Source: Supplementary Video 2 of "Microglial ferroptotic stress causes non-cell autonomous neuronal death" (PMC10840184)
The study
The authors use primary mouse glial and neuronal cultures, human ALS spinal cord and an ALS mouse model to ask whether ferroptosis, an iron-dependent cell death involving lipid peroxidation, contributes to neuronal death.

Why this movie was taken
It compares several ferroptotic stimuli in living mixed cultures of primary mouse microglia and astrocytes. Seven columns: control, RSL3 (GPX4 inhibitor), RSL3 + Lip1, erastin (glutamate-cystine antiporter inhibitor) + iron, erastin + iron + Lip1, iron, iron + Lip1. Lip1 is liproxstatin-1, a lipid radical scavenger used as a ferroptosis inhibitor. Four rows: microglia (magenta, labelled isolectin); lipid peroxidation (yellow, C11-BODIPY, oxidised relative to reduced dye); nuclei of microglia and astrocytes (blue, Hoechst); merge. Astrocytes have no marker of their own. Dyes were added 15 min before treatment and imaging. The clock runs from 00:20 to 10:00, apparently hours:minutes, about 20 min per frame. The scale bar length is not stated for this movie.

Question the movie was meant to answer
Does lipid peroxidation change over time under each treatment, in which cells, and does Lip1 make a difference?

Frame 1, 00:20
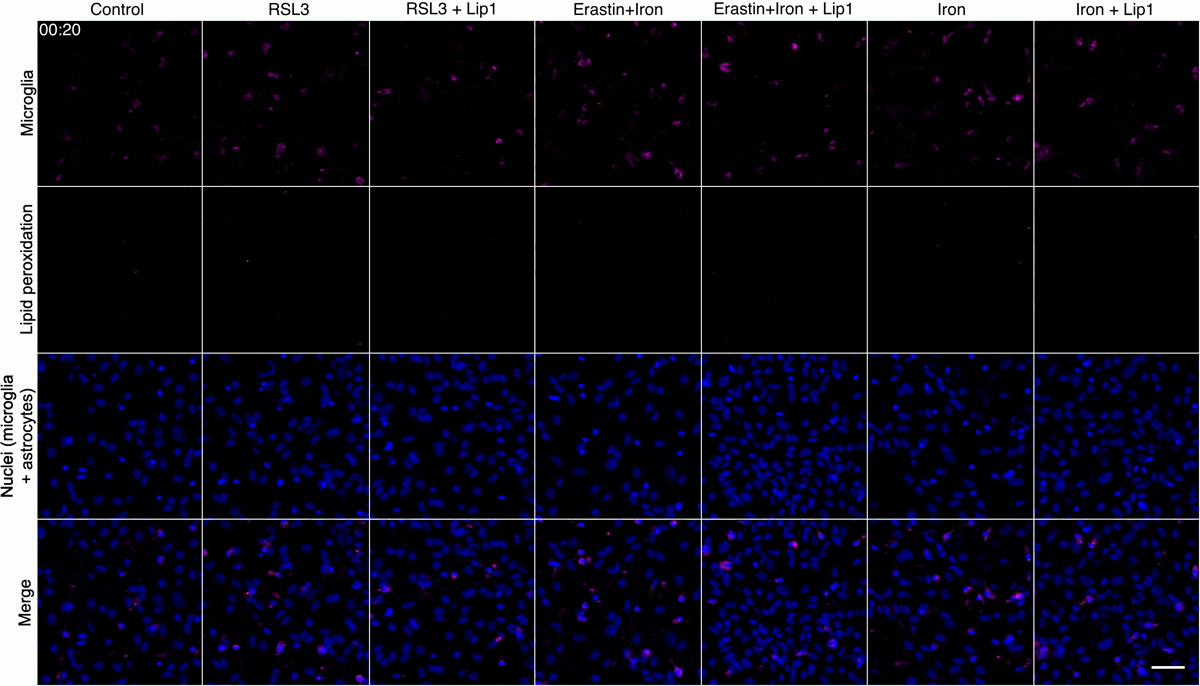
This culture mixes two kinds of glia that handle iron and oxidative stress differently. Microglia bind isolectin, and many of the stained cells sit over small, bright, compact nuclei. The more numerous large, oval, dimmer nuclei without isolectin are probably astrocytes, though they are identified only by exclusion.

Both cell types carry membrane phospholipids rich in polyunsaturated fatty acids, which iron-driven radicals can oxidise in a self-propagating chain. Normally, cystine imported in exchange for glutamate supports glutathione synthesis, and GPX4 uses glutathione to reduce lipid peroxides to harmless alcohols. RSL3 disables GPX4 directly. Erastin starves the pathway of cystine, so its effect should wait for glutathione to run down, while added iron feeds radical production. Lip1 traps the radicals that carry the chain, so it tests whether any later signal depends on lipid peroxidation.

At 20 minutes, membrane defences appear to be holding everywhere: oxidised C11-BODIPY is almost absent in all seven conditions, apart from a few isolated specks, including in control. Nuclei look intact, with no widespread shrinkage or loss. Cell density already differs between fields, being highest in erastin + iron + Lip1, so each culture is best compared with its own start rather than by raw cell counts.

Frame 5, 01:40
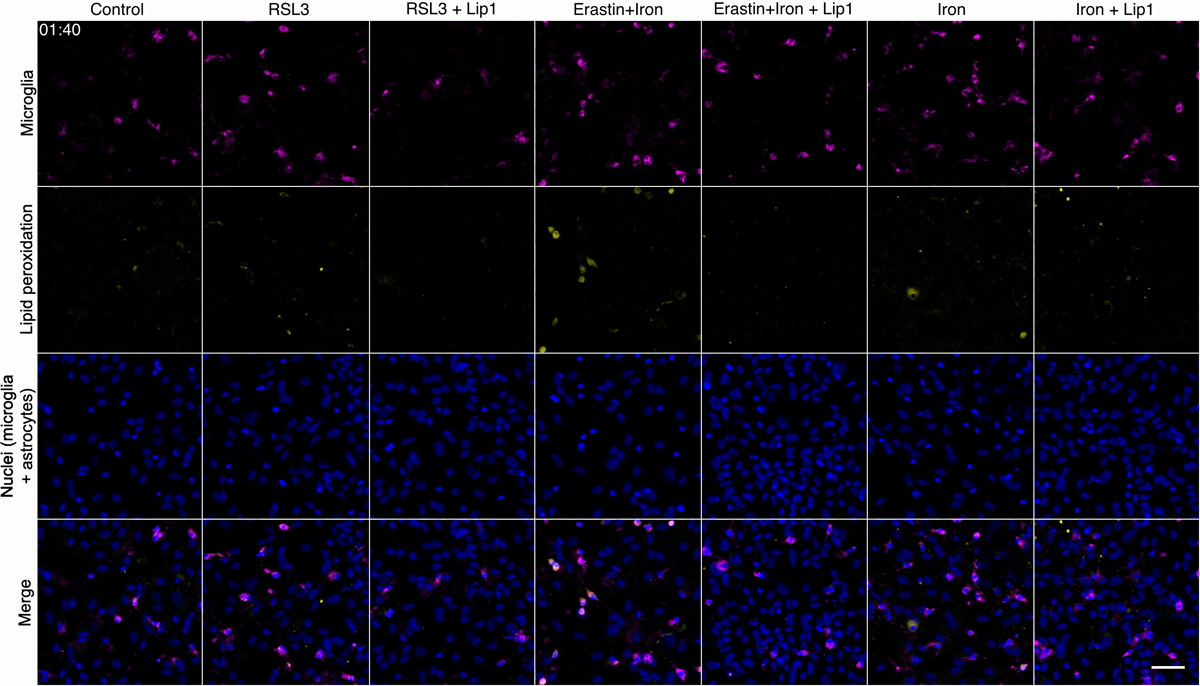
Lipid peroxidation is now overtaking membrane defences in a few cells, and the first clear group is microglial. In erastin + iron, oxidised C11-BODIPY appears faintly around 01:00, then strengthens through 01:40 in several rounded cells, most of which also carry isolectin. Microglia may take up more iron or have less antioxidant reserve, but the movie does not separate these.

Iron alone lights far fewer cells. One is large, its signal surrounding a small, bright, compact nucleus of the microglial kind but with almost no isolectin, so its identity is open; a smaller one near the field edge does carry isolectin. Blocking cystine import therefore probably adds to the iron load. I expected erastin to act slowly, yet with iron it outpaces RSL3, which shows only scattered specks, much like control.

With Lip1, erastin + iron stays almost dark, as expected if radical chains drive the signal. Iron + Lip1 has a few compact spots without clear isolectin, possibly debris. Nuclei largely persist, so oxidation precedes any widespread death. Isolectin brightens in every condition, probably through continued binding or uptake rather than a treatment response.

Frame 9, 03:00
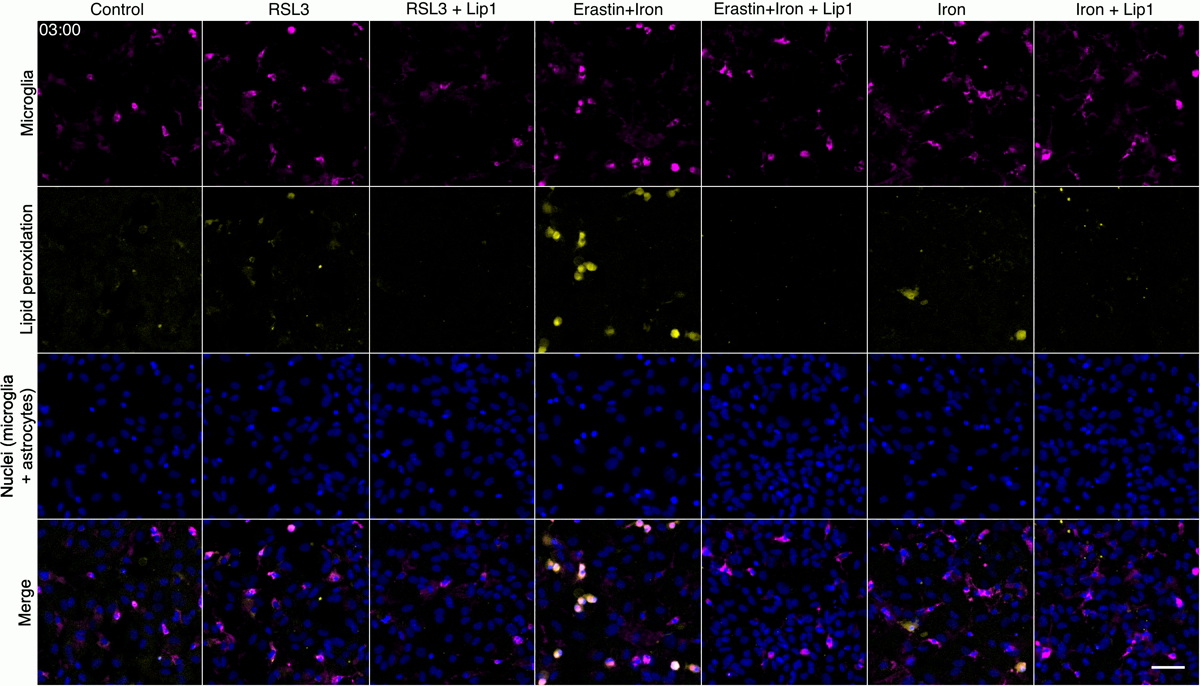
Lipid peroxidation is sweeping through the microglia exposed to erastin + iron in a staggered burst. Most of the cells that will be oxidised by now had lit up by 02:20, and at 03:00 about 70% of the isolectin-positive area carries oxidised C11-BODIPY. An elongated microglion turns on between 02:00 and 02:40 as it becomes more compact, and one near the field edge goes from dim to intense and round by 02:40. The stagger suggests that each cell crosses its own threshold, probably when glutathione and GPX4 repair no longer keep up with iron-fed radicals, but adjacent cells often switch on together, so shared surroundings or spread between touching cells could also contribute. Most surrounding large nuclei, presumably astrocytic, lack signal, although one diffuse oxidised cell has little isolectin.

The affected microglia keep compact nuclei, so heavy oxidation still precedes nuclear loss. Their rounding fits injury but does not prove death.

Iron alone still affects few cells: the large one pales and spreads at 02:40, then loses its rounded outline, and the one near the field edge brightens. RSL3 is beginning to act on microglia: faint signal touches several of them, about 40% of their area against 20% in control. Lip1 keeps erastin + iron dark while its microglia persist, so radical trapping prevents the oxidation rather than removing the cells that would show it.

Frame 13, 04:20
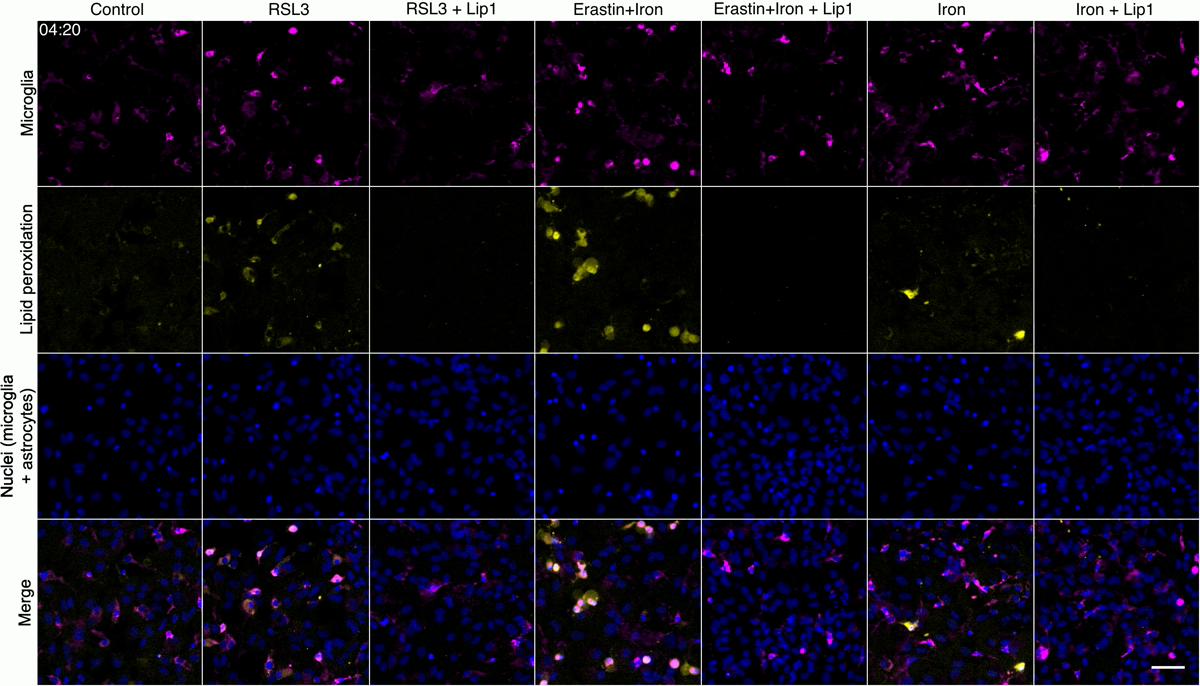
In erastin + iron, the oxidised microglia are moving from lipid damage towards membrane failure. Between 03:00 and 03:20, cells in the central cluster swell into broad, paler oxidised lobes that reach well beyond their isolectin-rich bodies; the oxidised area grows about 1.5-fold while its total signal does not fall, so the dye spreads through swollen cells. In ferroptosis, peroxidised membranes lose control of ions and water, so cells balloon. A very bright cell near the field edge behaves differently: it loses about half its signal by 04:20 with little further swelling, which fits leakage better than dilution. Compact nuclei remain in the swollen cells, so death is likely but not shown.

RSL3 now departs clearly from control. Oxidised C11-BODIPY rises gradually in many cells, often as a crescent or ring around the nucleus, and reaches about three quarters of the isolectin-positive area, against a sixth in control. Without GPX4, peroxides probably build up in internal membranes, but more slowly than when iron is added and cystine import is blocked.

Under iron alone, the same two cells intensify and the large one contracts, with little recruitment. RSL3 + Lip1 and erastin + iron + Lip1 stay dark, so the slower RSL3 signal also depends on radical chains.

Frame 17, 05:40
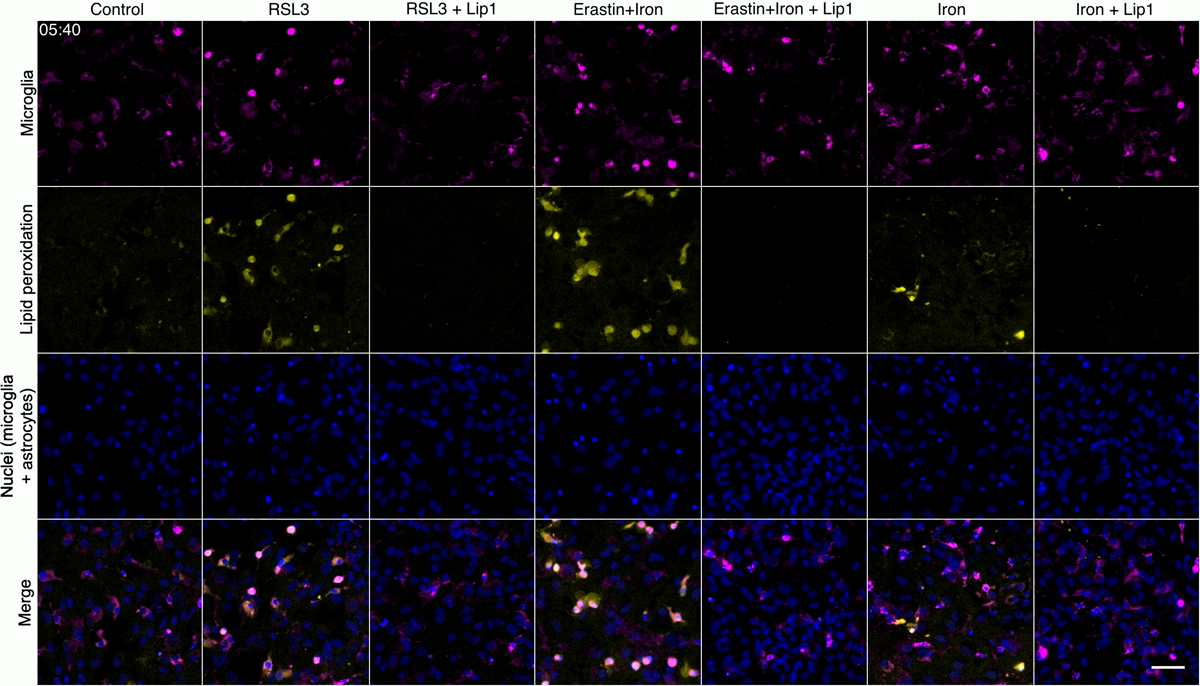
Microglia under erastin + iron are still crossing their oxidation thresholds, hours after the first. A compact microglion beside an already oxidised neighbour switches on by 05:00, peaks at 05:20 and is dimmer but broader by 05:40, with nearly the same total signal, as if its dye had spread through a swelling cell. Two more cells, far from the swollen cluster but close to each other, light up from about 05:00 and 05:20 while still elongated or irregular, with isolectin. Oxidation can therefore precede rounding. No sharp front sweeps the field, although local spread between neighbours is possible.

RSL3-treated microglia are advancing along a similar path: several crescents and rings become compact, filled bodies, suggesting that losing GPX4 eventually causes structural injury without added iron.

Under iron alone, neighbouring microglia appear to be dismantling the large oxidised cell. Its oxidised material stretches into pieces, and apart from the compact remnant around its nucleus, the share lying over isolectin-positive neighbours climbs from about 15% at 04:20 to over 60%, far above chance overlap. This is probably engulfment: ferroptotic cells display oxidised phosphatidylethanolamine that macrophages recognise as an eat-me signal (PMC8185102). Other cells show only weak signal, perhaps because their cystine supply still sustains repair. Lip1 continues to prevent recruitment in all three treatments, and most large, presumably astrocytic nuclei persist.

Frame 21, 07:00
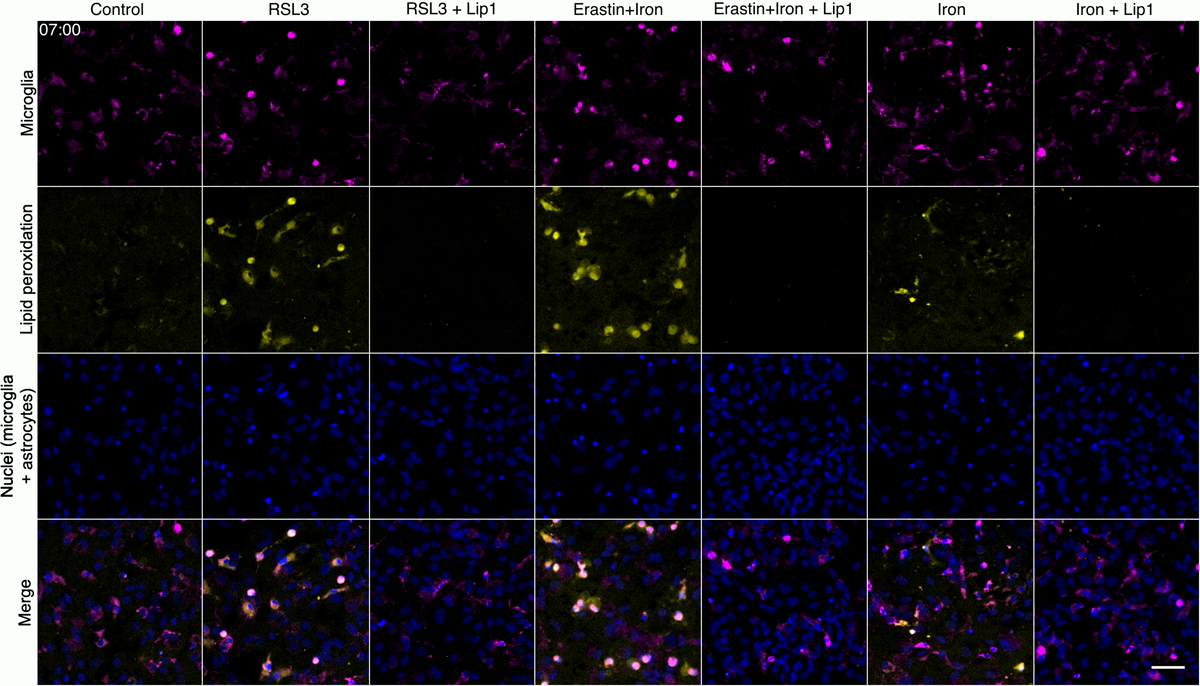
Under erastin + iron, one microglion has now run through the injury sequence within about 100 minutes of first lighting up. The irregular, isolectin-positive cell contracts by 06:00, becomes round and intensely oxidised by 06:20 to 06:40, then loses about a third of its signal by 07:00 without widening, while its compact nucleus remains. Oxidation therefore precedes rounding, as in RSL3-treated fibroblasts (PMC8167089), and the abrupt loss suggests that the membrane leaks rather than balloons. Its elongated neighbour sheds pale oxidised blebs by 07:00, another sign of membrane failure. The rounded cells oxidised earlier barely move or change, as expected of dead or dying cells. Faint diffuse signal between the bright cells has also climbed above control, so the surrounding, presumably astrocytic layer is probably beginning to oxidise, unless released dye explains it.

RSL3-treated microglia progress less uniformly: several stay compact, but others still carry oxidised lipid along elongated bodies and processes, so losing GPX4 does not round every cell at once. Under iron alone, the pieces of the large cell now lie almost entirely over isolectin-positive neighbours, with the remnant around its compact nucleus left behind. A thin, elongated cell lights up from 06:40, a rare late recruit of uncertain identity.

In RSL3 + Lip1, oxidation stays absent and microglia keep remodelling their processes, which suggests that Lip1 preserves living function as well as suppressing the dye signal. Large, presumably astrocytic nuclei show no widespread loss in any condition.

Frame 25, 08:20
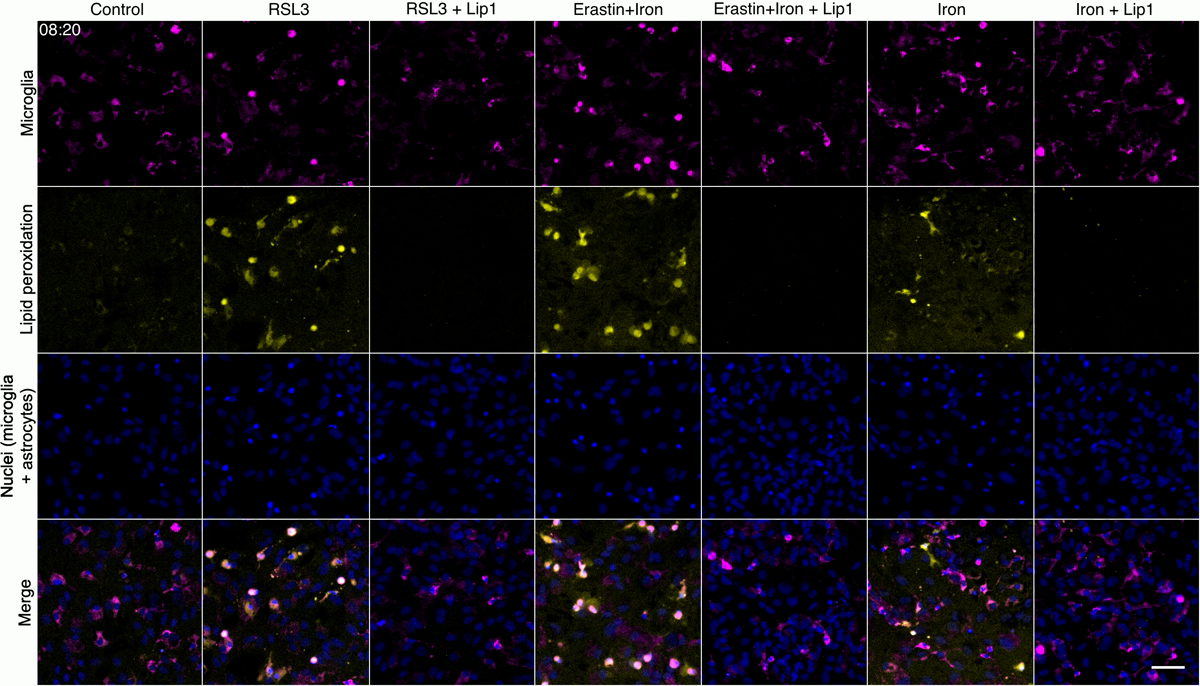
Iron alone is now driving one more cell to heavy lipid oxidation, late and in isolation. The elongated cell that was lighting up at 07:00 brightens through 08:20 in its body, around a compact nucleus, and along one tapering arm, while its other arm separates into a detached piece. It has little isolectin, so its identity stays open. The fragments of the earlier large cell dim within the microglia that overlap them, as expected if the debris is being degraded, though dye loss would look similar.

Oxidation is also spreading at low grade through the cell layer between the microglia. The diffuse signal has risen to about three times control under iron and nearly as much under erastin + iron, less under RSL3, and not at all with Lip1. It probably includes the presumed astrocytes, because in another movie from this study 200 to 500 nM RSL3 oxidises the whole glial sheet, though released dye could contribute.

Under RSL3, some microglia that had kept their processes are now losing them: oxidised processes thin and break into beads, while one nearby body becomes brighter and more compact. This probably reflects cytoskeletal and membrane failure following oxidation.

Most oxidised microglia in erastin + iron stay fixed, with little new recruitment, probably because most susceptible cells have already been affected. All Lip1 conditions remain largely dark, and their microglia still rearrange processes.

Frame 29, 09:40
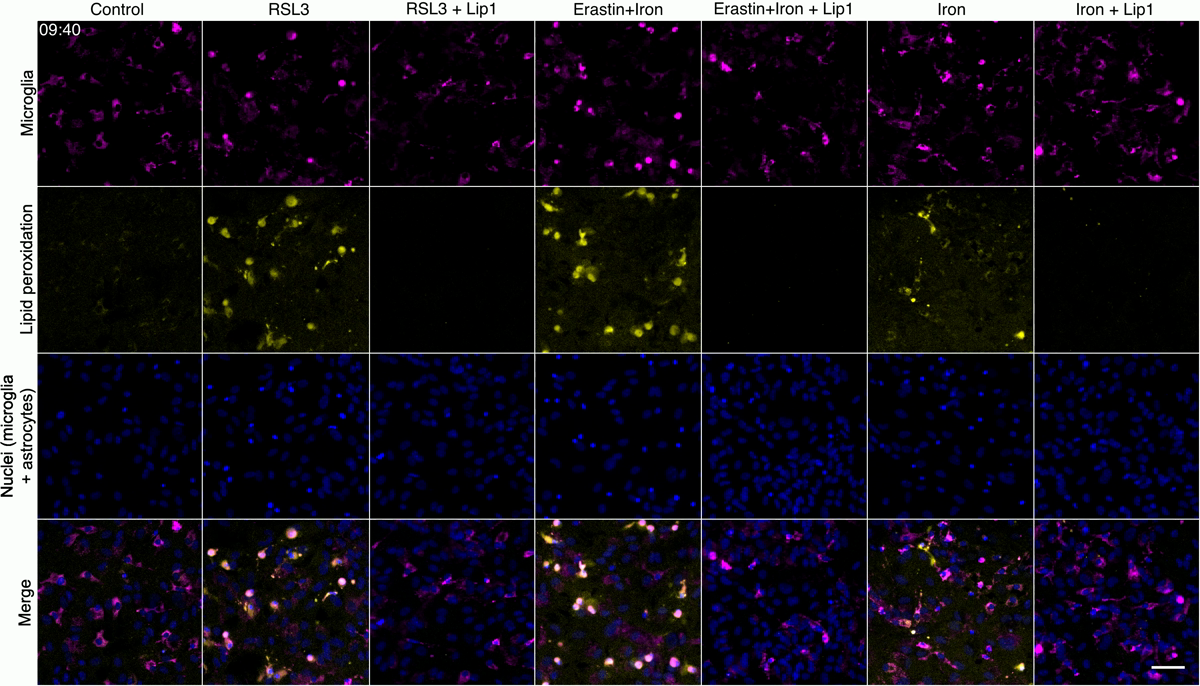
RSL3-treated microglia are now reaching the swelling stage, hours after those in erastin + iron. At 09:00 one rounded, intensely oxidised, isolectin-positive cell balloons to about 1.4 times its former area and dims, with its total signal unchanged, so the dye is diluted in a bigger cell. Other compact cells pale without widening, more like leakage. This supports a shared injury route from lipid oxidation to probable membrane failure, with different timing. The beaded RSL3 processes stay broken rather than recovering.

Under iron alone, the late elongated cell passes its peak at 08:40, then its oxidised process thins and breaks into pieces as its signal fades. A microglion overlapping a fragment of the earlier large cell stretches away by 09:00 with the oxidised material still inside its outline, which strengthens the case for uptake. Weak oxidation around the nuclei of isolectin-positive cells that have not rounded is still climbing while control stays flat, so their repair may be slowly losing ground rather than holding a steady level.

Erastin + iron is nearly static. The Lip1 cultures stay even darker than the faint control, so Lip1 probably also suppresses baseline oxidation. Large, presumably astrocytic nuclei persist throughout, pointing to greater microglial vulnerability over these hours.

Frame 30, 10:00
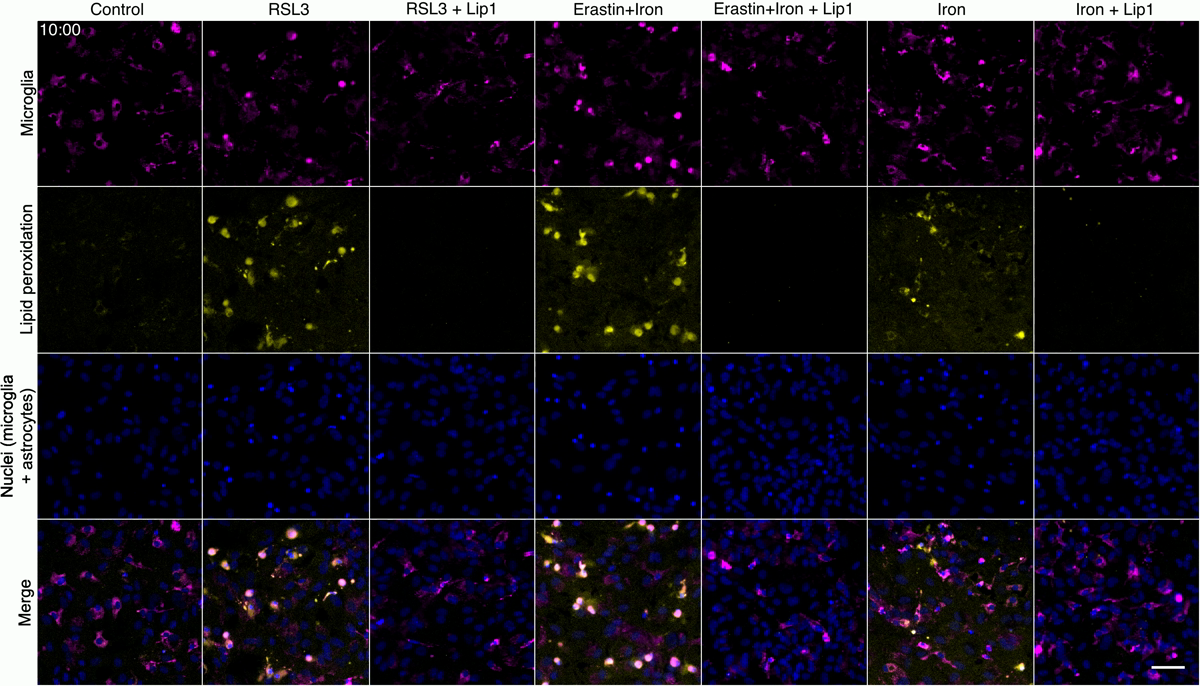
The cultures have nearly settled, and this last 20 minutes adds no clear new recruits to heavy oxidation. Under RSL3 and erastin + iron, the rounded, oxidised microglia hold their positions and shapes, and the broken RSL3 processes do not recover. Control microglia still make small changes in shape, so this stillness may reflect lost cytoskeletal activity in dead or dying cells. It is weak evidence alone, because the protected microglia in erastin + iron + Lip1 move almost as little in this step. Compact nuclei remain inside many oxidised cells, so they have not been cleared or fully broken down.

Under iron alone, microglia now reach the remnants of the late elongated cell: isolectin-positive processes touch both ends, and about half of its oxidised material overlaps isolectin, up from a third at 09:40. This resembles the dismantling of the first large cell and is probably uptake. Weak perinuclear oxidation still rises in unrounded microglia, so peroxide production appears to be slowly outpacing repair.

All three Lip1 cultures stay nearly dark with their microglia present, so radical trapping protected them from peroxidation for the full ten hours. Large, presumably astrocytic nuclei also persist. Without a membrane-integrity dye, however, death remains an inference from shape, immobility and signal loss.

